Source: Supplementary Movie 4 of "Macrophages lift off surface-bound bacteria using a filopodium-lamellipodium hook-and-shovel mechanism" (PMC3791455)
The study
The authors film J774A.1 mouse macrophages meeting type 1 fimbriated E. coli that are stuck to a surface, to analyse the mechanics of how the cells deal with firmly attached bacteria. The glass is coated with fibronectin, to which macrophages adhere, and with mannose-bearing RNaseB, to which the bacteria adhere through the fimbrial tip protein FimH. Bacteria settle for 10 min before macrophages are added.

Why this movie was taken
It follows one macrophage and one bacterium closely, so that the bacterium's position can be tracked over time. It is a single-panel live DIC movie at 37°C, in grey levels, with no fluorescent marker; brightness is optical contrast, not a protein signal. No inhibitor or antibody is mentioned for this movie. The printed clock (min:s) runs from 0:00 to about 15:55 over 319 frames, about 3 s apart. Scale bar 2 µm. No structures are labelled in the frames. Most assays used slow medium flow (0.1 ml/min); whether this one did is not stated.

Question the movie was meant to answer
What contacts does the macrophage make with the bacterium, and does the bacterium's position change, and when?

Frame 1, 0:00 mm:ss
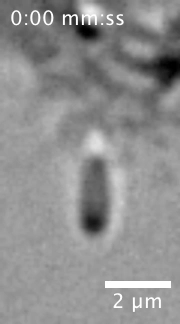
A J774A.1 macrophage is meeting a single E. coli that is anchored to the glass. The bacterium holds on through type 1 fimbriae, helical protein rods whose tip adhesin, FimH, binds the mannose on RNaseB. In other work, FimH grips mannose harder under tension and the rods uncoil to share load, so a cell held by many fimbriae resists being pulled off. The macrophage grips fibronectin, probably through integrins, and explores with actin-driven lamellipodia and filopodia. FimH can also bind mannosylated proteins on macrophages, so the fimbriae that anchor the prey could also tie it to the predator. To engulf it, the phagocyte must either break or peel these bonds, or work membrane between bacterium and glass. Tracking the rod asks when force actually moves it.

At this moment the bacterium lies flat as an intact rod about 2.4 µm long, its long axis pointing at the macrophage, whose uneven, low-contrast margin suggests a thin, ruffled lamella. That margin reaches close to the facing pole, but a contact cannot be confirmed; the bright spot there could be DIC shading of the pole rather than membrane. The sides and far pole look free of macrophage, so engulfment has not visibly begun. A single frame cannot show whether the rod is stationary.

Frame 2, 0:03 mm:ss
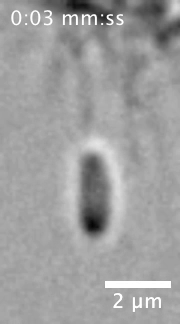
The macrophage's edge is being remodelled while the bacterium holds its place. Over these 3 s, the thick, high-contrast folds facing the rod give way to a flatter zone, and the nearest dark folds now lie roughly 1 µm farther back. That probably reflects actin-driven ruffles collapsing or being drawn back, although the speed is high and the crisper outline around the rod means a small focus shift could contribute.

Faint strands now run through the flattened zone, one ending close to the bacterium's near pole. It could be a filopodium, a retraction fibre or a fold in a thin lamella, and contact remains unproven. The bright spot at that pole has given way to an even rim, so it was not fixed shading of the pole; a transient membrane contact or the focus change could explain it.

The far pole stays put and the rod keeps its orientation, so its anchorage shows no sign of yielding.

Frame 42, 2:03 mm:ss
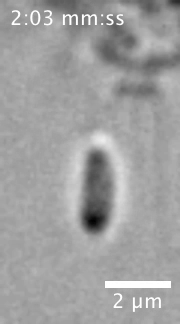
The macrophage keeps probing near the bacterium, and the rod now gives its first small sign of yielding. The folds go on rearranging within tens of seconds, as expected of actin-driven ruffling. From 1:03 to 1:09 a short, bright, bead-like link bridges much of the gap, probably a thin protrusion touching the near pole, though the membrane junction is not resolved. A much fainter dark strand lies in line with the pole beside it and stays detectable through much of the interval, probably one thin filopodium.

Between about 0:42 and 1:03 the near pole swings sideways by about 0.15 µm, tilting the rod a few degrees. It returns upright by 1:09, while the link is at its longest, and tilts again by 1:18 with the link gone. The tilt therefore does not follow the bright link, and a steady pull through it is unlikely. A pull through the faint strand would fit, as would sway on slack near-end fimbriae. Both ends also shift together by about 0.1 µm at times, which stage drift could explain. Most anchorage evidently holds, and no engulfing cup is visible.

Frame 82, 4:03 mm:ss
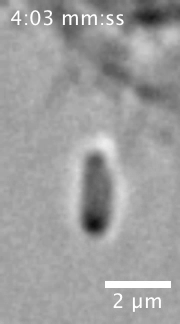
The macrophage is reorganising its front, and the bacterium gives up most of its tilt without breaking free. From about 2:24 to 3:03 the earlier folds break up and re-form. By 3:24–3:42 they make one oblique ridge, with fainter material, probably thin lamella or a small protrusion, extending from it beside the near pole.

The rod stays tilted until about 3:03, then comes most of the way back within about 6 s, the near pole shifting roughly 0.1–0.2 µm in all while the far end stays nearly fixed. The tilt was thus reversible rather than a lasting resettlement. The faint strand in line with the pole can be made out up to about 3:00 and then only close to the pole, so release of a weak tether with stretched fimbriae recoiling would fit. The pole also moves away from the side where the faint material advances, so a light push from that edge remains possible.

From about 3:42 a bright patch builds on that shoulder of the near pole and by 4:03 makes the pole look narrower. This may be membrane touching it, though DIC shading remains possible. No cup is visible, and most anchorage evidently holds.

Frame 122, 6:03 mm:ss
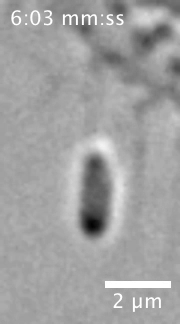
The macrophage keeps sampling the space around the bacterium with thin protrusions, and makes one brief, stronger-looking contact. At 4:24–4:36 the bright patch on the near pole's shoulder sharpens into a cap with a short bright stalk pointing to the folds, probably a protrusion touching the pole. It has gone by 4:42. The thick folds break up, lie farther back around 5:03–5:24, then re-form by 6:03, so ruffling continues without net advance. By 5:33–6:03 a straight strand passes alongside the rod, roughly 1 µm away, probably a filopodium or the edge of a very thin lamella that misses its target. A fainter one lies in line with the near pole for much of the time after 4:30, so one thin, lasting contact is possible although DIC cannot resolve a junction.

The near pole leans about 0.1 µm toward the stalk's side by 4:18, stays there while the stalk is present, and comes upright by 4:48 as it goes, which fits a brief weak pull. It leans again at 5:24 with no bright patch, so contact there is not required. The far end barely moves. Loosely held near-end fimbriae could allow this sway; the overall anchorage holds.

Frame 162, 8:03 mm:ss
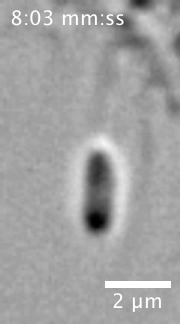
The macrophage keeps probing through thin extensions rather than advancing its front, and the bacterium rocks again on a largely intact anchorage. The thick folds form a network at 6:42, become sparse by 7:24 and rebuild as a ridge that lies farther back by 8:03, while a strand, probably a filopodium, repeatedly appears alongside the rod at 7:03, 7:42 and 8:03.

The near pole leans away from that strand by 6:42, then swings back toward it by roughly 0.2 µm between 7:03 and 7:42, easing slightly by 8:03. A second, fainter strand stays roughly in line with the near pole through most of the interval, clearest at 7:24 and 8:03. In another movie of the same study a macrophage filopodium stays linked to a surface-bound bacterium for about 40 min, so a lasting tether is plausible here too. The swing toward the macrophage's bulk would suit a weak pull through it, but the junction is unresolved and slack alone could allow the motion. The far end shifts only about 0.1 µm, which drift could explain. Loosely held near-end fimbriae still seem likely, and no cup is visible.

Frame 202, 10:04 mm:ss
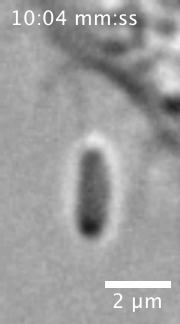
The macrophage shifts from thin probing to bringing a thick part of its front up to the bacterium. Until about 9:03 its folds keep breaking up and re-forming, with a faint strand lined up with the near pole at 8:24. From 9:18 to 9:30 a thick, ridge-like protrusion ends against the shoulder of that pole. This is the strongest contact candidate since the bead-like link, although overlap above the rod cannot be excluded. By 9:42 the ridge has withdrawn. A short, straight filopodium then stands out from the margin at 9:48–9:57, and a second dark strand points at the near pole at 9:54–10:00. By 10:04 a smooth, concave margin lies about 1.5–2 µm away, probably under tension between fibronectin adhesions.

The near pole keeps its lean as the ridge arrives. Mostly between 9:21 and 9:33, it swings by about 0.2 µm away from the ridge's side while the far end barely moves. A push would fit, but the swing finishes as the ridge draws off, so release of a contact fits about as well. From 9:45 to 9:57 both ends then shift sideways together by 0.1–0.2 µm. Slight slippage of the anchorage is possible, but stage drift is at least as likely. No cup is visible.

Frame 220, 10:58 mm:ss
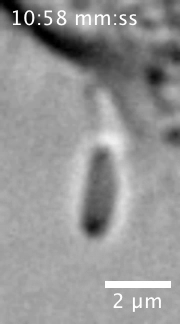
The macrophage now makes its most convincing physical link to the bacterium. A broad, flat lamella surges to within a few tenths of a micrometre of the near pole by 10:13–10:22, with a thick fold beside the rod's flank, then draws back. As it retreats, a faint strand stands in the gap at 10:37–10:40 and by 10:58 a stout connection over 1 µm long lies beside it. It is probably a filopodium or drawn-out membrane left attached at a contact, perhaps through FimH and mannosylated surface proteins.

The near pole swings toward the macrophage's bulk three times, by about 0.2 µm each: at 10:07 as the lamella approaches, again by 10:31, and within 9 s after 10:49. Between swings it returns upright, at 10:16 and 10:49. In the last swing the link's end moves with the pole, as coupling would predict, although the rod's own bright optical rim moves too. The motion is sideways rather than along the link, so a simple pull does not explain it. The far end shifts only about 0.1 µm early on, within possible drift, and acts as a pivot. Near-end fimbriae yield and recoil; the rod stays anchored, with no cup visible.

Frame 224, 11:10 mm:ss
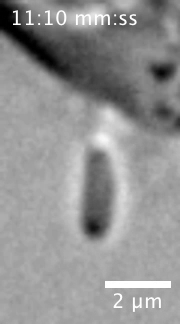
The macrophage keeps its link to the bacterium while pushing its own front toward it. The connection shortens from about 1.5 to 1 µm and broadens, but the rod is not being reeled in: the cell margin at the link's base advances by roughly 0.5 µm. Most of this happens after 11:04, as the margin becomes a smooth, dense edge, probably a lamella thickening and spreading behind an actin-driven front.

The near pole swings back by about 0.2 µm between 11:01 and 11:10, away from the macrophage's bulk, while the far end stays nearly fixed. The bright end of the link follows the pole, but the rod's own optical rim is bright there, so this does not prove mechanical coupling. The approaching front may have slackened the link, letting stretched near-end fimbriae recoil; a gentle push through a stiffening protrusion would also fit. The rod remains anchored, with no visible cup around it.

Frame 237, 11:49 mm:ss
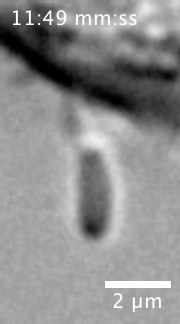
The macrophage reinforces its link into a wider attachment, and the bacterium pivots without being drawn in. By 11:22 a dark strand has appeared alongside the bright connection, running from the margin toward the near pole, and it persists and thickens through 11:49. Strand and bright zone together may be a broadened, raised protrusion or a thin web of membrane, although DIC shading could produce some of the brightness. A second short projection, probably a filopodium, sprouts farther along the margin by 11:31.

The rod keeps its lean toward the macrophage's bulk until 11:22. Its near pole then swings about 0.2 µm toward the strand's side by 11:43, passing slightly beyond upright, while the far end shifts under 0.1 µm. A sideways pull through the strand fits, as does a nudge from the lamella that bulges on the opposite side at 11:31; fimbrial recoil could contribute. The gap does not close, so fimbriae still resist reeling in, even as the margin thickens and folds build behind it.

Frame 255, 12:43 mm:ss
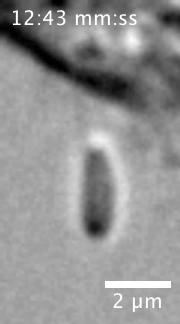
The macrophage tries more thin protrusions around the near pole, then gives up the visible ones, and the bacterium stays anchored. At 11:58 a second strand, probably a filopodium or the edge of a thin lamella, reaches the opposite flank, so strands straddle the pole until about 12:16. They shorten and fade by 12:25. At 12:34 a short bright projection from the lamella briefly nears the pole, but it is gone by 12:43. The thick margin draws back about 0.3 µm as a flat, low-contrast sheet, probably thin lamella, spreads beside the rod without touching it.

While the strands straddle it, the rod moves lengthwise toward the macrophage's bulk, the near pole by about 0.2 µm and the far end by about 0.1 µm. After they fade at about 12:25 the near pole slides back by 0.1–0.15 µm over some 20 s, with the far end following by less. A weak pull that stretches fimbriae and is then let go would fit both steps. However, the two ends move largely together, so drift may contribute, and the return is slow rather than an abrupt recoil.

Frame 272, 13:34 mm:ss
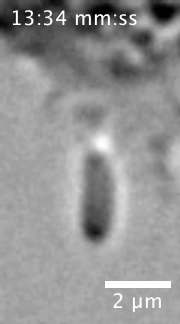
The macrophage swaps its thick edge for a thin sheet that spreads up to the bacterium, and the rod begins to slide away from it. The dense margin breaks up from 13:01. At 13:01–13:07 short, finger-like ridges, probably filopodia or ruffles in a thin lamella, cross the gap, one of them reaching the near pole. By 13:16 they have flattened, and at 13:25–13:34 a faint sheet, probably actin-driven lamella, fills much of the gap, with an arc-shaped fold just ahead of the pole.

The near pole leans away from the macrophage's bulk at 13:07, swings 0.2–0.3 µm toward it by 13:19 as the ridges vanish, and returns by 13:25. A brief pull by a retracting ridge fits, as does recoil after a push. Over the interval the far end also slides by about 0.1 µm lengthwise, away from the macrophage, with the near pole moving the same way. A gentle push loading the fimbriae would fit, though drift of this size cannot be excluded.

The pole's bright cap becomes compact and sits off-axis by 13:34, as expected if membrane contributes to it, though DIC shading remains possible. No cup is visible.

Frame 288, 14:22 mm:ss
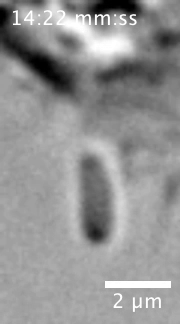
The macrophage now brings its thin sheet to the bacterium's flank, and the rod tilts and shifts slightly away from it. By 13:49 the lamella has a taut, angular outline pointing toward the near pole. By 14:07 its smooth oblique edge runs right up to that pole, leaving sheet beside the flank facing the macrophage's bulk and open glass on the other. A separate strand, probably a filopodium, lies about 1.5 µm from that flank.

Mostly between 13:49 and 13:58, the near pole swings about 0.1 µm sideways away from the sheet and stays there through 14:22. Over the same seconds the whole rod moves lengthwise away from the cell, the far end by under 0.1 µm, and then gives much of this back by 14:13. A push by the spreading edge against elastic fimbriae fits. However, the bright cap splits into short prongs and fades to a thin rim meanwhile, so a released membrane tether and fimbrial recoil could also explain the swing. That loss strengthens the case that the cap was partly membrane.

By 14:22 thick ruffles have built up behind the edge, about 2 µm from the pole. No cup is visible, and the anchorage holds.

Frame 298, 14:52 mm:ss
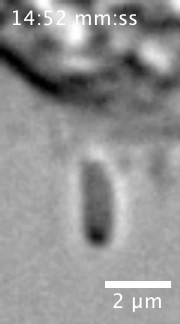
The macrophage renews its touch on the near pole, then thickens its front behind it, and the whole rod takes a small step away. From 14:28 a bright, pointed cap returns where only a thin rim remained, and through 14:37 it tapers toward the thin sheet. This is probably membrane re-engaging the pole, perhaps through FimH, though DIC shading is not excluded. Meanwhile the thick edge fold breaks up and vanishes by 14:37. It rebuilds by 14:43, becomes a dense wedge pointing at the pole by 14:46, and rounds into a smooth margin about 1.5 µm away by 14:52, as actin-driven ruffling could produce.

As the wedge forms, between 14:37 and 14:43, the far end shifts about 0.1 µm away from the macrophage and does not return by 14:52. A push along the axis that stretches fimbriae would fit, though drift of this size remains possible. The pole's visible tip recedes further, by about 0.25 µm in all, so the rod looks some 0.15 µm shorter. A rigid rod cannot shorten, so membrane also overlaps the tip or that end tips slightly out of focus. The lean deepens briefly at 14:43, then eases. No cup is visible.

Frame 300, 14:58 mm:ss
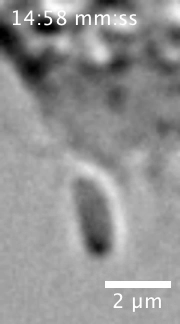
The macrophage's lamella now spreads right up to the bacterium and probably pushes it, giving the largest and most abrupt whole-rod displacement so far. The thick folds behind the front break up and recede as thin sheet fills the gap, and by 14:58 its oblique edge runs to the near pole. This fits actin-driven spreading, although a fold lying down could also flatten the front.

Over these 6 s the far end shifts about 0.3 µm away from the macrophage, mostly by 14:55, so it is no longer just a pivot. The near pole's visible tip moves about 0.5 µm back and swings 0.3 µm away from the sheet, tilting the rod to about 10°. Part of the tip's retreat is apparent shortening by about 0.2 µm, probably membrane overlapping that end or the end tipping. A faint dark structure beside the rod stays nearly in place, which argues against stage drift. Fimbriae probably stretch or uncoil, or some FimH bonds slip and re-form.

A bright arc wraps the near pole and the flank facing the sheet. It may be membrane starting to cup the rod, but DIC shading could produce it, and engulfment is not shown.

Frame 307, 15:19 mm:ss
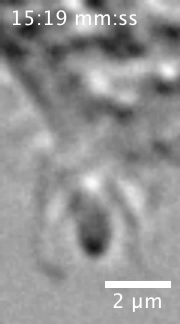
The macrophage now surrounds the bacterium, in the first convincing sign of engulfment, while the far end stays put. After 15:04 a small protrusion pushes out on the open-glass side of the near pole. By 15:13 thin membrane runs down that flank, and by 15:16 a second arm lies along the other. By 15:19 the first arm extends past the far pole, having advanced at roughly 0.2 µm/s, probably by actin polymerisation. The arms stand about 0.5–1 µm off the rod and have not visibly met, so this looks like a loose, open cup rather than tight zippering. The arc at 14:58 condensed into a compact cap within 3 s, so it was not a stable cup edge.

The near pole swings upright by 15:13 as the first arm arrives, then leans back slightly; the far end shifts only 0.1–0.2 µm. The visible rod shortens by roughly 0.4 µm, probably because membrane covers the near end or that end lifts. Fimbriae evidently still hold the far end, and closure is not shown.

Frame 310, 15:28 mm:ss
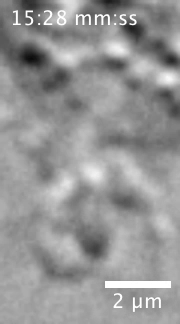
The macrophage is closing its cup around the bacterium's far end, while the rod stays where it was anchored. The first arm holds its reach until about 15:25. By 15:28 its tip has swept roughly 0.6 µm around beneath the far pole as a dark crescent, again near 0.2 µm/s, as expected of an actin-driven rim. It still stands about 0.5 µm off the pole. The second arm behaves differently: its thin line breaks up after 15:19 and a thick fold forms beside the rod's near half, leaving only a faint possible edge farther out. The arms have not visibly met, so closure remains unproven.

The near half of the rod loses contrast and only the far end stays distinct, probably because membrane is spreading over the bacterium, although lifting of the near end out of focus could contribute. The far end shifts under 0.1 µm, so its fimbriae evidently still hold. The macrophage is therefore extending around anchored prey rather than first pulling it free.

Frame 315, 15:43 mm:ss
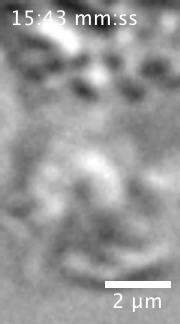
The macrophage completes its wrap around the bacterium in outline, and the anchored far end now yields. By 15:31–15:34 the first arm's loose crescent has drawn in against the far pole. By 15:37 a new rim appears beyond that pole on the second arm's side, and by 15:43 it is a layered edge over 3 µm wide, spanning both sides about 1 µm past the pole. The two arms have probably merged into one lamella, though DIC cannot show membrane fusion or a sealed phagosome.

As the first arm closes in, the dark far end shifts about 0.4 µm sideways away from it, mostly by 15:37. From 15:34, just before the outer rim appears, it also starts moving toward the cell body, covering about 0.3 µm by 15:40 and over 0.4 µm by 15:43 as it fades. A push from the arm overlapping with an inward pull fits, with fimbriae stretching or bonds failing. However, covering membrane blurs the pole, so the last step is less certain. A thick, curved fold hides the near half. This displacement accompanies wrapping, as if engulfment itself supplies the detaching force.

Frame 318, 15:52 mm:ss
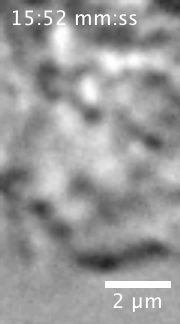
The macrophage now draws its wrapped front back toward the cell body, and what remains visible of the bacterium appears to go with it. The rim beyond the far pole retreats steadily by about 0.7 µm, near 0.1 µm/s, while its layered folds condense by 15:52 into one smooth, dense edge that probably marks thicker, contracting cytoplasm. Actomyosin tension could do this, as could rim actin disassembling.

The dark patch taken for the far end moves inward by 0.5–0.6 µm by 15:49, in step with the rim, then becomes very faint. This continues the inward movement already under way and supports a pull, with bonds breaking or fimbriae stretching, but a cytoplasmic fold could mimic the rod. A second dark patch nearer the cell body stays almost still, so not everything inside the wrap is moving.

The curved fold over the near half breaks up by 15:49, and thick, granular material, ruffles or vesicles, advances about 1 µm from the cell body. The macrophage is probably consolidating around its prey, although neither phagosome sealing nor full detachment is shown.

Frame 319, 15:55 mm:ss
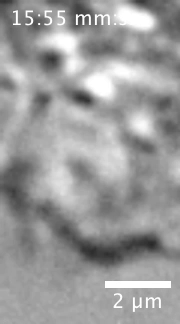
The macrophage keeps drawing its wrapped front inward and pulls it into one continuous edge. Over these 3 s the rim beyond the bacterium's former far pole retreats another 0.2–0.3 µm, close to its earlier pace. The separate dark folds along the first arm's side join it as a smooth, curved margin. Actomyosin tension along the edge would fit this, as would the sheet thickening as it shortens.

Inside, the patch followed as the rod's far end is barely visible but shifts 0.2–0.3 µm toward the cell body, still keeping pace with the rim. The clearer dark patch farther in, which had been almost still, jumps by about 0.5 µm the same way. It is more likely a fold or another part of the rod than the far end. Several nearby folds also move back, so ruffles or vesicles could mimic transport.

The movie ends with the bacterium enclosed in outline: mostly pivoting near-end movements during repeated probing, then larger displacement around spreading and wrapping. Uptake with bond failure is likely, but neither phagosome sealing nor complete detachment is shown.

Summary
A J774A.1 macrophage takes on one E. coli rod anchored to the glass, probably by many FimH–mannose bonds. The cell spreads on fibronectin by lamellae and ruffles, probably actin-driven, while the fimbriae resist displacement. For about 13 min ruffles and stouter protrusions come and go near the facing pole, with likely contacts at 1:03–1:09, 4:24–4:36, 9:18–9:30 and 10:37–12:16. Much of this time a very faint strand also lies in line with that pole, probably a long-lived filopodium. The near pole sways by about 0.1–0.2 µm, while the far end behaves mostly as a pivot, so the anchorage yields elastically or locally but holds. From 13:01 a thin lamella replaces the thick edge and reaches the rod's flank by 14:07. Between about 12:30 and 14:00 the rod slides slowly, by 0.2–0.3 µm, away from the cell. At 14:52–14:58 the lamella probably pushes it another 0.3 µm. Two membrane arms flank the rod at 15:13–15:19. The far end shifts from about 15:31 and moves toward the cell from 15:34, as a rim forms beyond it by 15:37–15:43. From 15:43 to 15:55 the wrapped front retracts, probably carrying the bacterium inward.

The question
The movie answers this partly. The macrophage appears to hold a thin, possibly lasting filopodial contact, adds brief thicker ones, then makes broad contact through a lamella, and finally wraps the rod in outline. The bacterium's position does change. Small near-pole swings recur from 0:42–1:03 onward, but the far end stays within 0.1–0.2 µm of its start until about 13:30. Clear displacement comes only around lamellar contact: a slow slide, then the abrupt shift at 14:52–14:58, both away from the cell body. The far end then moves sideways by about 0.4 µm at 15:28–15:40 and inward from 15:34, at roughly 0.06 µm/s, to the end. The timing of rocking and displacement is fairly clear. Contact junctions, full detachment and phagosome sealing are not resolved, and the rod cannot be tracked reliably after about 15:49.

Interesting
First, the rod pivots about its far end for minutes while a faint strand points at its near pole. In another movie of this study a filopodium stays linked to a bacterium for about 40 min. A thin tether may thus hold prey without dislodging it. I am fairly sure of the pivoting but less sure the strand is one continuous filopodium. A membrane marker, or pulling each pole with optical tweezers, would test this.

Second, the first large displacement is away from the macrophage. A spreading lamella may load or peel bonds by pushing before any pull. Type 1 pili extend under load (PMC3683016), so such a shift need not break them. I am moderately sure of the abrupt step, because a nearby structure stays nearly in place; drift could contribute to the slow slide. Traction-force imaging, or inhibiting Arp2/3 versus myosin II, could separate push from pull.

Third, the arms stand 0.5–1 µm off the rod and advance at about 0.2 µm/s before drawing in. This suggests wrapping can begin as a loose, lamella-like cup rather than tight receptor zippering. I am moderately sure of the gap, although membrane too thin for DIC could bridge it. Membrane and F-actin markers in TIRF or confocal imaging, with FimH-deficient bacteria anchored another way, would test it.

